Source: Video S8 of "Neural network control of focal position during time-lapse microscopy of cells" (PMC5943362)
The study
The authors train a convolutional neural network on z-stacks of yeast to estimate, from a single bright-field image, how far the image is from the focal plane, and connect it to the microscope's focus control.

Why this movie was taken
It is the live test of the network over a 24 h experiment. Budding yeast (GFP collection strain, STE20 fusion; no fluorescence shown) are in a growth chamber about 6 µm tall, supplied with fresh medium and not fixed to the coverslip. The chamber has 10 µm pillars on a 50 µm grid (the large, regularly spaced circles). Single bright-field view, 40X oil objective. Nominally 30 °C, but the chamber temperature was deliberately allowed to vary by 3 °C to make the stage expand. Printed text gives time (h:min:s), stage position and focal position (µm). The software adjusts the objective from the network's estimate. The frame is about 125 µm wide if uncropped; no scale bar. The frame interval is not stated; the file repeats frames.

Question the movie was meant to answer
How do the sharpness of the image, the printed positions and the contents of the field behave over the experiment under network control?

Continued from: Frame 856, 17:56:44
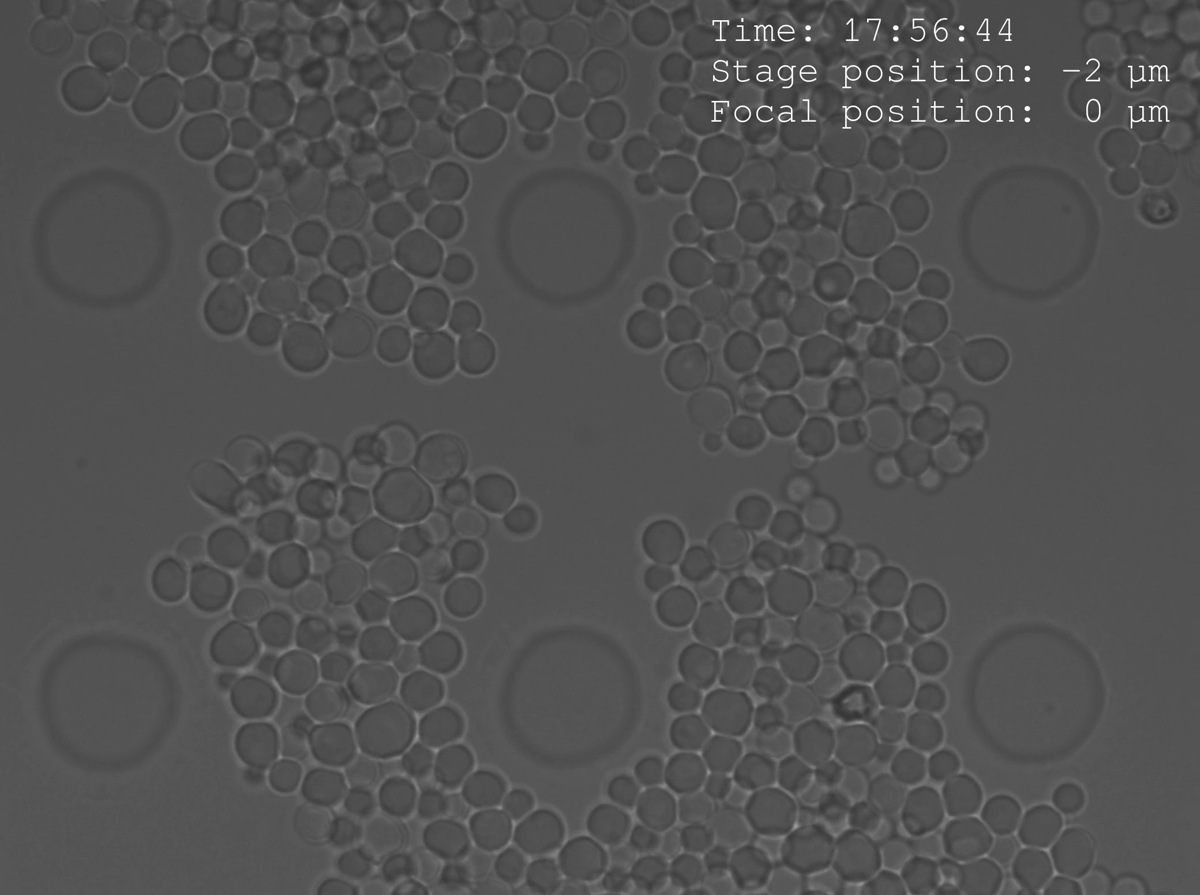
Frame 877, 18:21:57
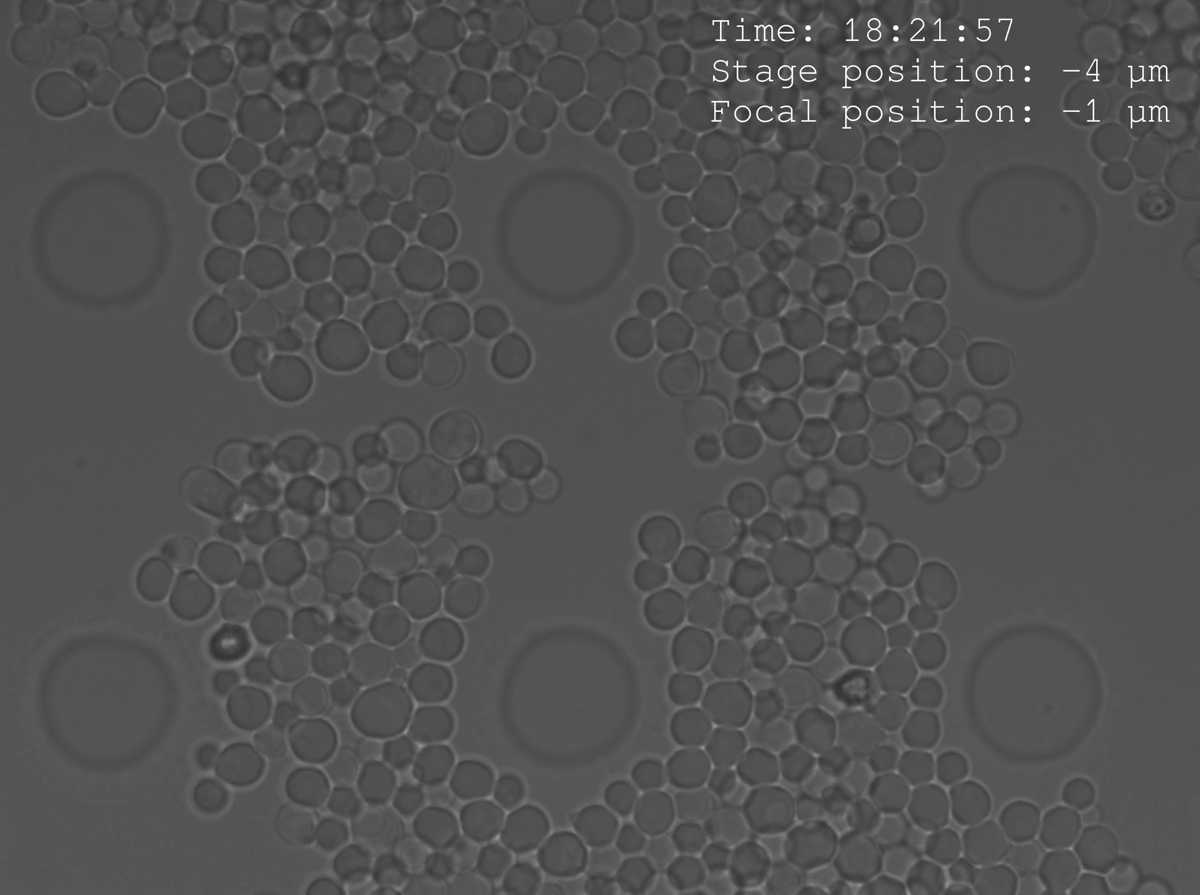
Two more cells appear to fail abruptly, and almost together, while the colonies keep growing. A cell on the chain's left flank looks normal at 18:05, shows a faint internal ring at 18:07 and by 18:10 has a heavy dark rim and bright core; it contracts from about 5 to 4 µm. A large upper-right-colony cell looks normal at 18:07, is dark-rimmed by 18:10 and keeps shrinking until about 18:19. Both stay altered at focal positions from −1 to 0 µm, so this is not a focus effect. Sudden turgor loss through a failing membrane is likely. The cells lie tens of micrometres apart, so the timing may be chance or a shared stress such as light or a change in medium, and death remains unproven without a dye.

Neighbours still grow: the bud on the upper-right colony's large pale cell widens from about 2 to 3 µm. Edge cells of the upper-left colony move 3–4 µm outward, probably pushed from within. At the chain's upper right, the budded mother swings about 4 µm, mostly after 18:11, and her bud turns pale, probably by changing height.

Stage position steps from −2 to −4 µm at about 18:05 and then stays between −5 and −4 µm, while focal position stays within ±1 µm and outlines remain readable.

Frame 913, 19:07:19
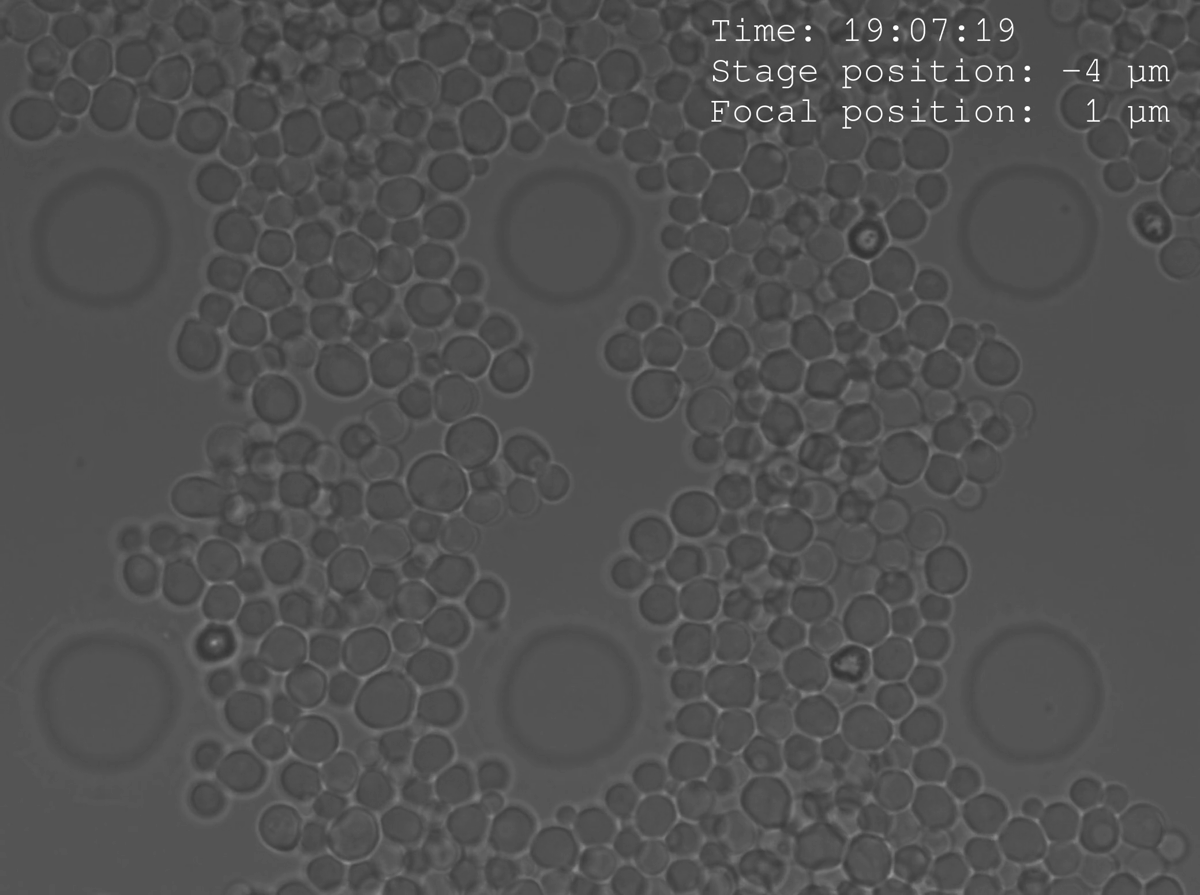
The growing colonies now join across both remaining gaps, leaving continuous cell columns between the pillars. The upper-right and lower-right colonies press together by about 18:44. The upper-left colony approaches the chain from above, its large lower-edge cell moving about 2–3 µm, and cells touch on the right side by 19:07. As at the earlier junction, expansion from both sides probably suffices without strong adhesion.

At the lower-right colony's upper left, a large pale cell becomes clearly outlined and protrudes between 18:52 and 18:59, probably squeezed outward and to a new height. A tiny bud is visible on that flank by about 18:52.

The three dark, failing cells in these colonies persist, and the lower-right one is carried about 2.5 µm. The granular far-right cell becomes heavily dark-rimmed, strengthening the case that it too is failing.

The chain's budded pair darkens and pales with little stage movement (−4 to −3 µm) while focal position alternates mostly between 0 and 1 µm, supporting an optical cause. Outlines remain readable.

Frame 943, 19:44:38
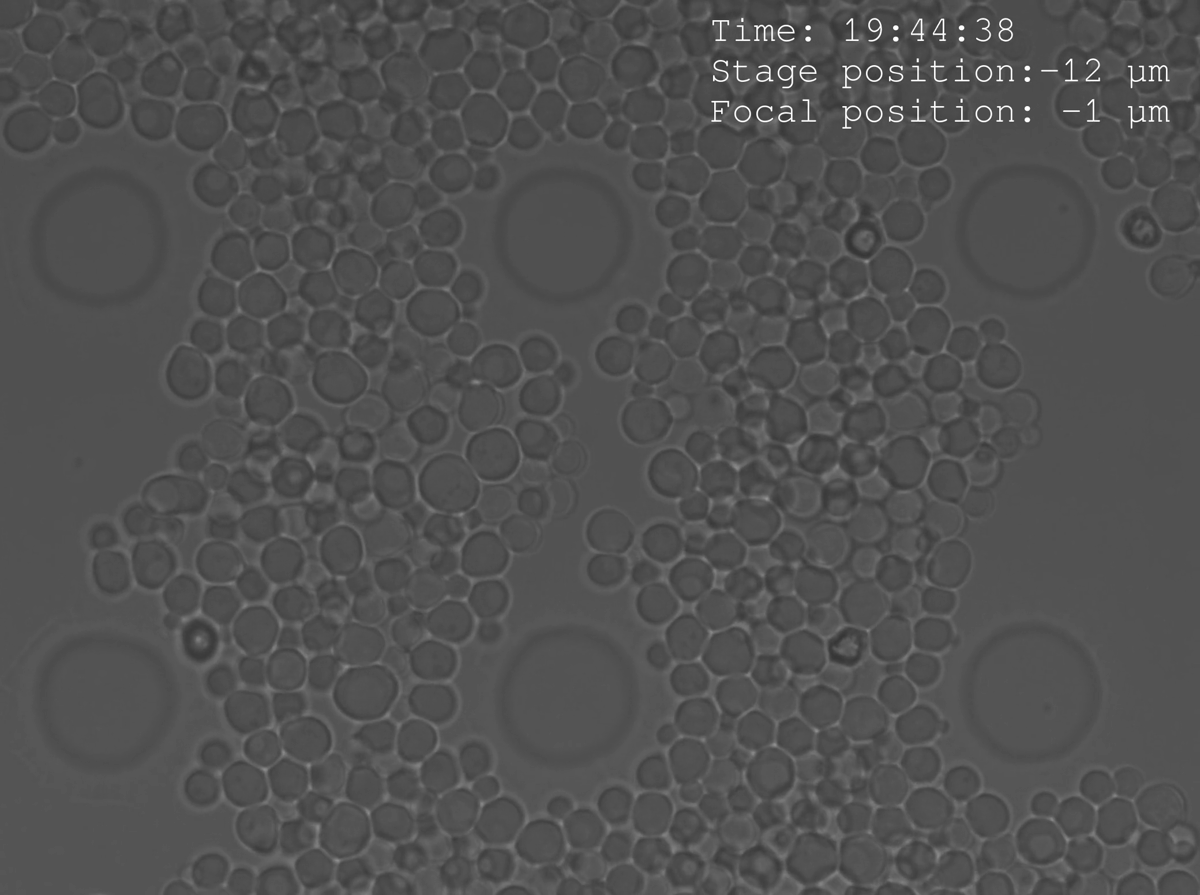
Growth in the newly joined columns now closes the rest of the left-hand junction and drives the flanks outward. The upper-left colony and the chain press together across most of their boundary by about 19:27. Pale, overlapping outlines there suggest that confined cells slip past one another in height. Right-flank cells at the junction move about 2–3 µm outward and the chain's left tip about 3 µm. A pair on the facing flank of the right column advances 3–4 µm, narrowing the space between columns from about 7 to 3 µm at its tightest. Another merger looks likely.

Budding still feeds this push: a barely visible right-flank chain bud enlarges to about 2 µm, and a tiny bud appears on the lower-right colony's right flank. The dark, failing cells persist, carried passively.

Stage position falls from −4 to −12 µm, mostly within 25 min, the fastest sustained drift in hours. Focal position stays within ±1 µm and outlines remain readable, so correction holds despite crowding.

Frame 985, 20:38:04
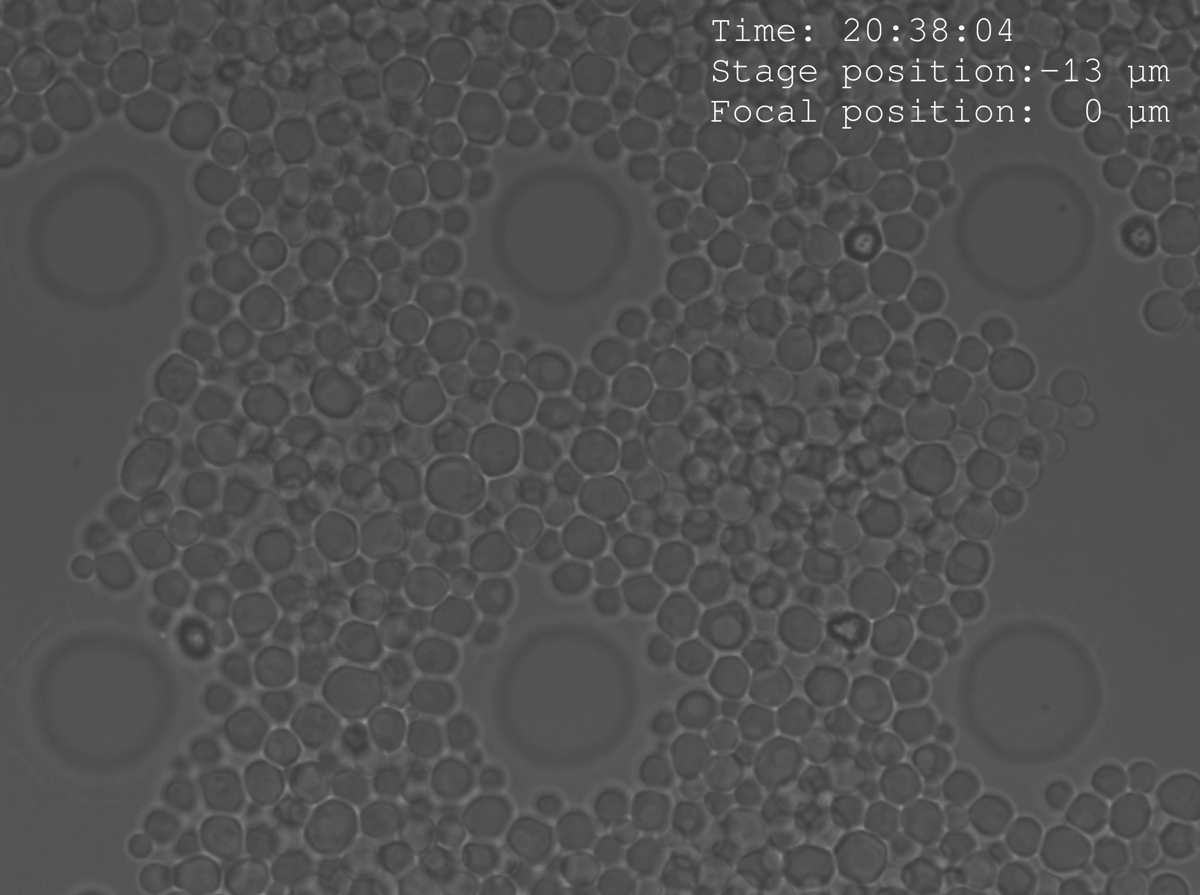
The two columns now merge between the central pillars, as predicted, and growth pressure is turned into cell rearrangement. A small cluster on the left flank shifts abruptly and touches the right column at one point by 19:50; contact then broadens and the columns are joined by 20:13. Large flank cells of the right column advance 5–7 µm, and the bridge encloses cell-free pockets around both central pillars. Medium may reach the interior more slowly there, though neighbouring cells show no obvious stress.

Inside the right column, outlines become increasingly overlapped and dark–bright across a patch while edge cells stay readable, so crowded cells are probably sliding over one another rather than failing. Pale cells on its outer flank move about 5 µm into free space, probably off the focal plane.

Budding continues: a small cell emerges at the chain's left tip by about 20:13 and reaches roughly 2.5 µm. The dark, failing cells persist without recovering.

Stage position varies from −10 to −14 µm while focal position stays within ±1 µm, so correction holds.

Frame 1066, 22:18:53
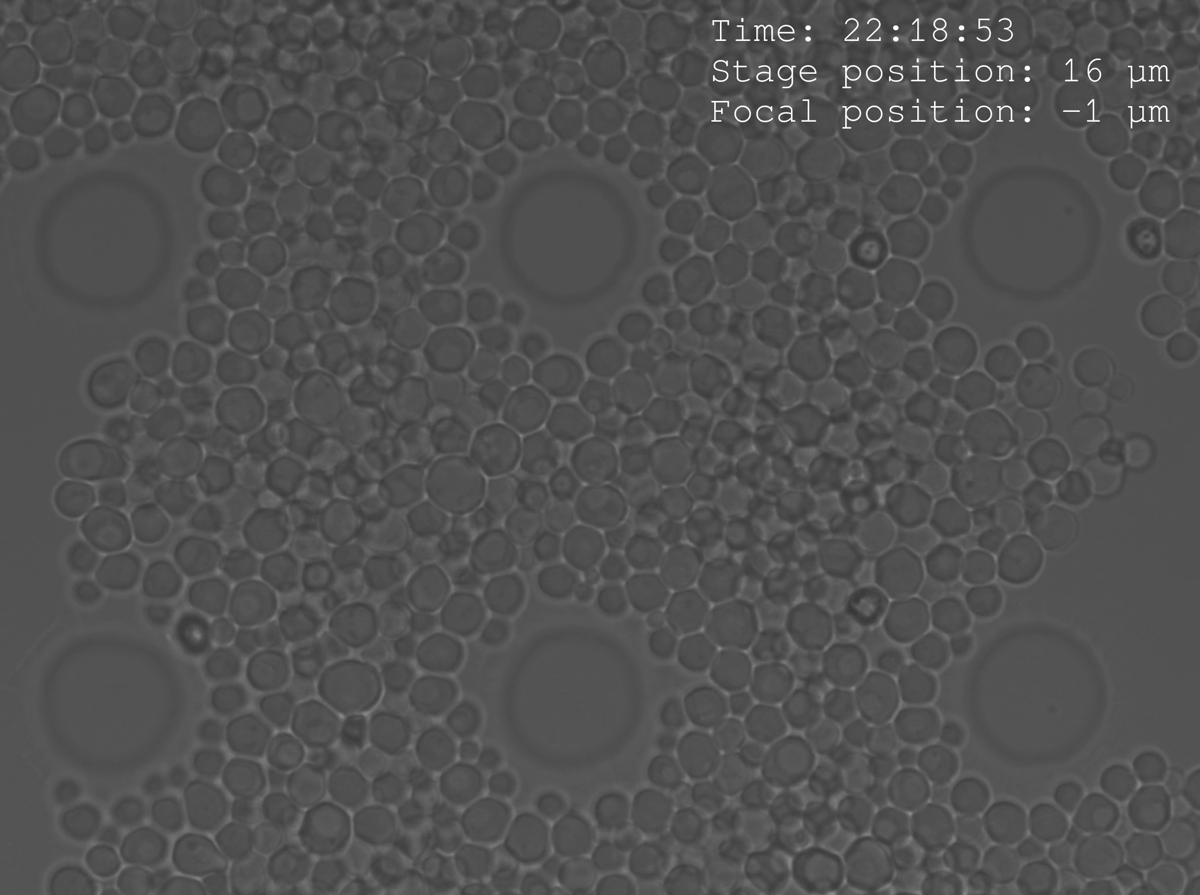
Growth pressure first keeps driving the joined columns into free space, then fades over about an hour until the whole population almost stops. Large cells on the left flank advance about 7 µm relative to the pillars, nearly all by 21:45, turning the chain's pointed tip into a broad front. The slowdown is not confined to that front. Around 20:30, small neighbourhoods in both columns still shift by up to 0.5 µm in half an hour and many rearrange beyond recognition; from about 21:30 nearly all remain recognizable and shift only about 0.2 µm, and after 21:50 even less. Such a simultaneous interior halt points to slower growth and division rather than a wedged edge. It begins before the large change in stage position, so that change cannot have started it. Nutrient limitation in the crowd, mounting compression or an earlier temperature change remain possible.

Pockets around the central pillars stay cell-free. The dark, failing cells persist, and the lower-right one is carried about 3 µm, mostly before 21:45. Another small, dark-rimmed, bright-cored body appears within the overlapped right-column patch by 21:45 and stays: either a failing cell or one displaced in height.

Stage position moves from −16 µm at 21:40 to 12 µm by 22:05 and then 16 µm, the largest correction so far. Focal position reads −1 µm throughout the rise and −1 to 1 µm otherwise, and edge outlines remain readable, so the network holds focus in a crowded field.

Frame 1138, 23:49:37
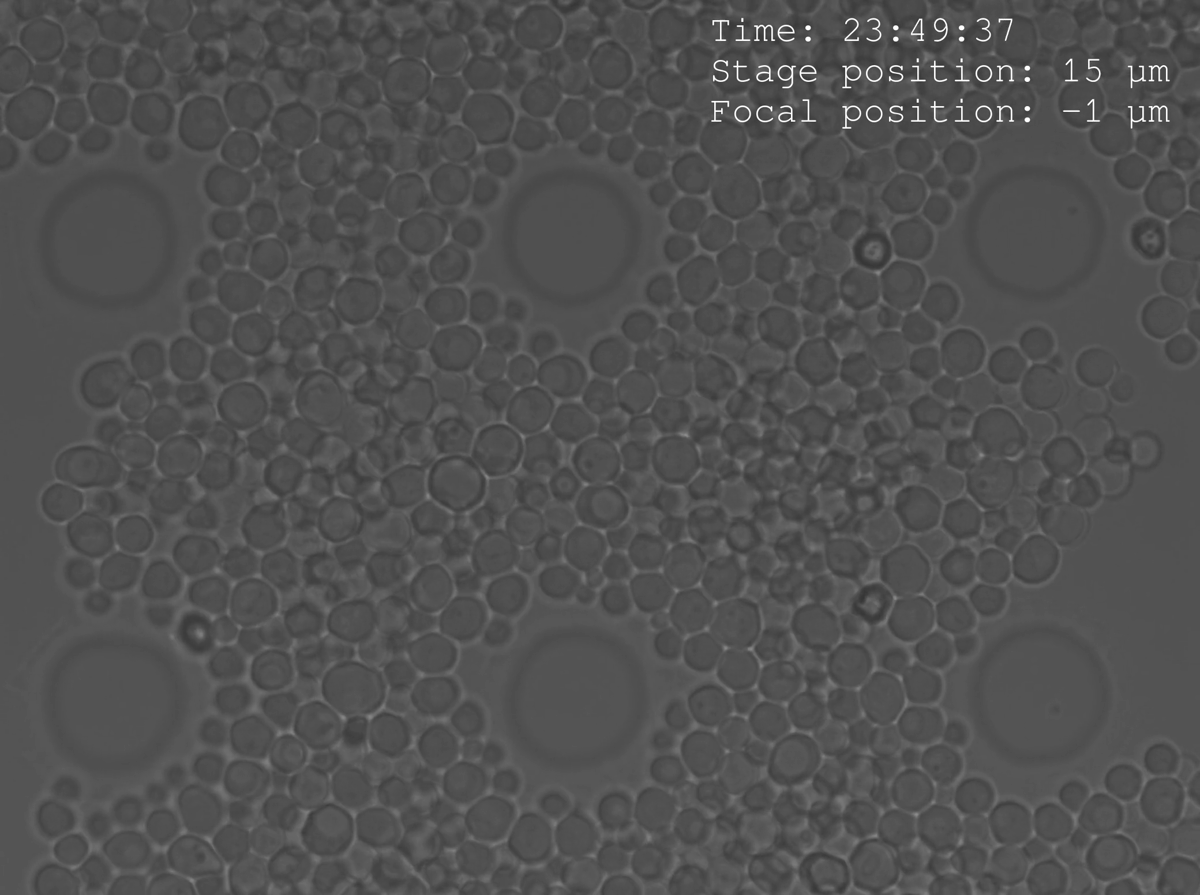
The yeast have almost stopped growing as well as spreading. In 90 min the left front advances only about 1 µm relative to the pillars, and interior neighbourhoods in both columns stay in register to within about 0.2 µm over successive half-hours. Cells at readable edges keep the same neighbours and nearly the same size, whereas continued interior division would have reshuffled them. A wedged front alone would not still the interior, so slowed growth is the better reading. The lower-left edge still spreads about 2 µm, and some interior cells change contrast as though shifting in height. Confined yeast elsewhere build growth-induced pressure that inhibits growth and division (PMC11809470), but this field still has free space, so local nutrient depletion or the temperature change could equally slow the cycle; these images cannot separate them.

The established failing cells remain dark-rimmed and in place. The small body in the overlapped patch weakens at focal position +1 µm and returns at −1, so displacement in height now seems likelier than failure. A similar neighbour becomes conspicuous by 23:34.

Stage position rises from 16 to 22 µm, then falls to 15, while focal position stays within ±1 µm. Edge outlines remain readable despite the overlap, though pillar rims have lost about half their starting contrast or more. Control holds to the end, with a small unexplained offset.

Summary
Budding yeast grow by polarized secretion into a bud, and weakly attached daughters stay near their mothers. Fifteen cells in four groups at 0 h became several hundred. Cells and their margins occupied about 6% of the open area at the start, 15% at 5–8 h and 91% by 22 h. In the first 3 h, two counted colonies grew by one to one and a half doublings. From about 5 to 8 h, loss of loosely held cells, probably to medium flow, offset much of the growth; at 5:28–5:30 the chain shed a budded pair that probably became the trio later captured by the lower-right colony. Later, interior division pushed packed edges outward: the chain touched the lower-right colony by 15:20, the remaining left and right gaps closed around 18:44–19:27, and the two columns touched at 19:50 and were joined by 20:13. Crowded cells then overlapped, probably by slipping past one another in height. A few cells became granular or dark-rimmed and shrank, from 8:37 onward and abruptly at 18:05–18:10, while neighbours kept budding. From about 20:50 movement within the whole crowd faded, and after 21:50 it almost stopped, probably because growth slowed.

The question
The movie answers this partly, and favourably. Stage position ranged from −16 to 24 µm, with its largest change, 28 µm, between 21:40 and 22:05. Focal position stayed within ±1 µm in about 98% of the frames examined; isolated −2 µm readings came at the start, near 3:40–4:15, at 7:05, 14:06 and 15:30. The residual depended on direction: −1 to −2 µm while stage position climbed fast (0:00–0:25, 21:45–22:05), and often +1 µm while it fell (5:10, 7:45, 19:15), as expected if the correction lags slightly. Cell outlines remain readable from sparse (0:00) through packed (18:21) to confluent (23:49). Pillar rims, however, fade steadily, losing about half their contrast by 18 h at every focal reading, and do not recover when stage position rises again. Either the held plane crept relative to the chamber or the growing cell layer scattered light; the printed focal position does not report it. Overlapped patches at 23:49 are hard to judge because cells sit at different heights. The movie shows no uncontrolled run, temperature trace or independent focus measurement, so the network's contribution and accuracy are not isolated.

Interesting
1. Isolated cells fail among budding neighbours. The chain's flank cell and a large upper-right cell changed within about 5 min of each other near 18:07, tens of micrometres apart. This could reflect chance, ageing, light damage or a shared stress. Yeast elsewhere shrink as they become permeable to propidium iodide (PMC8689514), so altered physiology is fairly certain and death is likely but unproven. Adding propidium iodide, varying light dose and tracking each cell's bud count would separate these.

2. Growth seems to stall across the whole crowd. The left front advanced about 7 µm between 20:38 and 22:18, but only about 1 µm in the next 90 min, and interior neighbourhoods in both columns stopped rearranging too. The slowdown began before the large stage excursion at 21:40. Slower growth is likely; local nutrient depletion, temperature or compression, which inhibits confined yeast elsewhere (PMC11809470), could cause it. Tests are faster medium flow, constant temperature, a cell-cycle reporter and chambers of different height.

3. Cell-free rings persist around the pillars despite crowding, often bordered by small cells at 23:49. The roof may be lower near each pillar and exclude large cells, or flow may clear the margin. The rings are clear; both explanations are guesses. Mapping chamber height with a fluorescent dye and stopping flow would distinguish them.

